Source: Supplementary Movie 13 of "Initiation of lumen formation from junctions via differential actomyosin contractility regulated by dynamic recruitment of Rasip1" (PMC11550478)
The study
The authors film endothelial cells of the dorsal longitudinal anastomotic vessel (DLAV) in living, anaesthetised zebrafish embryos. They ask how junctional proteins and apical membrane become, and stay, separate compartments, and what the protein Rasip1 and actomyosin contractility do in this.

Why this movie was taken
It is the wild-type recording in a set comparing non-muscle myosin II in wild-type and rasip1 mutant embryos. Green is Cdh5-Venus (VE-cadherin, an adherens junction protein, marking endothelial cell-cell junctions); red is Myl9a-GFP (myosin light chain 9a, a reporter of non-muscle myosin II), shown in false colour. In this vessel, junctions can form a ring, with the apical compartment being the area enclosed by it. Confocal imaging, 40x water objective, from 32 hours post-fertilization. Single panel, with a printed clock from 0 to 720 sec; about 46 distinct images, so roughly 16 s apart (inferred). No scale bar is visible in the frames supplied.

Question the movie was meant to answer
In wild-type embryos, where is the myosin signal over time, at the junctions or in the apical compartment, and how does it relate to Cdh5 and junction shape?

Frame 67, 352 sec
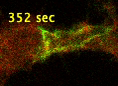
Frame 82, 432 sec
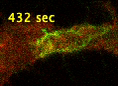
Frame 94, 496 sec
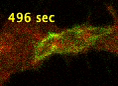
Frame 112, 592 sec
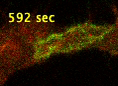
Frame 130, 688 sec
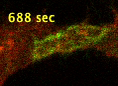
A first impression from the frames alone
Border replacement runs backward: a new Cdh5 front forms ahead while the old border collapses inward. Seen: from 368 to 400 sec diffuse Cdh5 extends over the flanking cell. By 432 sec a new line stands ahead of it. The old border condenses to an oblique band at 448-464 sec, shrinks to an inner focus by 480-496 sec and flattens into the lower junction by 688 sec. Established: in junction-based lamellipodia the old junction is pulled forward to merge with the new one, so this outcome is the reverse. Inference: handing the border over this way could add newly covered membrane to the apical compartment in one step, giving a route for enlarging it other than gradual junction sliding. A tilting contact or a second overlapping junction moving through focus could look similar.

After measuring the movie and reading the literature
New vessel junction forms as old border moves inward
In one normal zebrafish vessel junction ring, a new junction line appeared ahead of the old border while the old line moved inward with a myosin spot and faded, but the ring did not clearly grow, and a tilting contact could look the same.

At the broad end of one wild-type VE-cadherin (Cdh5) ring, the first reader saw a new border form ahead while the old one collapsed inward, the reverse of published junction-based lamellipodia. The tests that would settle its meaning cannot be run here: there is no z-stack, apical marker or photoconverted Cdh5.

The picture itself is real. A single border at 256-320 s is followed by diffuse Cdh5 ahead and then a second line. Both lines are found together in 17 of 17 images from 464 s and in 0 of 19 from 160 to 448 s on the central strip; two flanking strips give 13/17 and 16/17. The outer edge advances while the old border moves inward, and drift is small. The old border fades as an inner focus; its flattening into the lower junction is not resolved. This is one event in one ring.

Several measurements weaken the larger claim. The old border had been moving inward for minutes before. The ground the new front covers was Cdh5-positive at the start, and double lines were present in up to 3 of 10 early images. My first area measurement proved threshold-dependent. With a local threshold the pole shrinks by about a third and regains only 2-5%. One-step enlargement is therefore not supported, though apical membrane was not labelled. The ring end also rotates during the change, which suits a tilting contact in a flattened stack.

A Myl9a hotspot sits on the old border and moves inward with it, but does not consistently lead it, so a pulling role is untested.

The source paper already reports new boundary Cdh5 with inward detachment of old clusters in rasip1 mutants, and apical clusters after myosin aggregation in 7/9 mutant and 1/12 wild-type cells. Fig. 5I shows this movie only to 192 s. Mutant Movie 9 shows a diffuse front with the old line left inside, but that line later returns outward. Wild-type Movie 7 shows no clear case at 60 s sampling. In the closest wild-type study, the old junction is pulled forward to merge.

Verdict: a real pattern in one wild-type ring, probably (about 50%) the same kind of old-border detachment described in the mutant, with a tilted or overlapping contact the serious rival (about 35%). What may be new is only its occurrence in a wild-type ring. Counting left-behind and pulled-forward borders in z-stacks of many rings, with Podxl1 and photoconverted Cdh5, would decide it.

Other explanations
1. Tilted or rotating contact, or a second overlapping junction, seen in a flattened stack (about 35%). For: the paper's stacks are flattened; the ring end rotates at 400-480 s; the lower outline shifts several px near x 40; pole area hardly changes; double lines existed earlier at 0-144 s. Against: diffuse Cdh5 comes before the line; the old line keeps its own Myl9a hotspot for minutes.
2. Ordinary junction-based lamellipodium with forward merging (about 8%). For: diffuse VE-cadherin then a distal junction matches. Against: the old border moves away from the new one, though the movie may end before a merger; in mutant Movie 9 the old line does come back outward.
3. One-step enlargement of the apical compartment (about 4%). Against: only 2-5% of pole area regained, on ground held before. Apical area itself was not labelled, so this is unsupported rather than disproved.
4. Drift, bleaching, duplicated frames, crosstalk (about 3%). Against: divergence within one image, small drift, regular triplets, clean control. Bleaching did affect my fixed-threshold area.

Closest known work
PMC11550478 (source, opened): nearest. Same sequence, new boundary Cdh5 plus inward detachment of the old cluster, in rasip1 mutants; 1/12 wild-type cells with apical clusters. Left as new: one possible wild-type ring showing the hand-over, unplotted.
PMC6119192 (opened): JBL with diffuse VE-cadherin and a new distal junction; there the old junction is pulled forward to merge, here it moves away.
PMC11564304 (opened in part): myosin-rich constriction alternating with expansion of wild-type rings, and loop retraction with Myl9a; no hand-over described in the passages read.
PMC5738342, PMC7815704, PMC8380458: abstracts only, not opened.

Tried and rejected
Withdrawn after re-testing: full area recovery and 'no net gain' from one fixed threshold; the low of 939 px depends on threshold and bleaching, and a local threshold shows only 2-5% regained at the pole. With a bleaching-scaled threshold, late whole-ring area is 4% (threshold 45) or 9% (60) above the start, and 57% at 75, so whole-ring area cannot settle growth.
Myl9a leading Cdh5 inward: not supported.
2D tracking of the Cdh5 focus jumped to another junction after 368 s; kymograph peaks used instead. A registration script failed and was rerun.
Movie 7 kymograph: inner streaks, not decisive.
Searches gave no paper on inward loss of the old junction in wild-type endothelium; titles and abstracts in open PMC only.

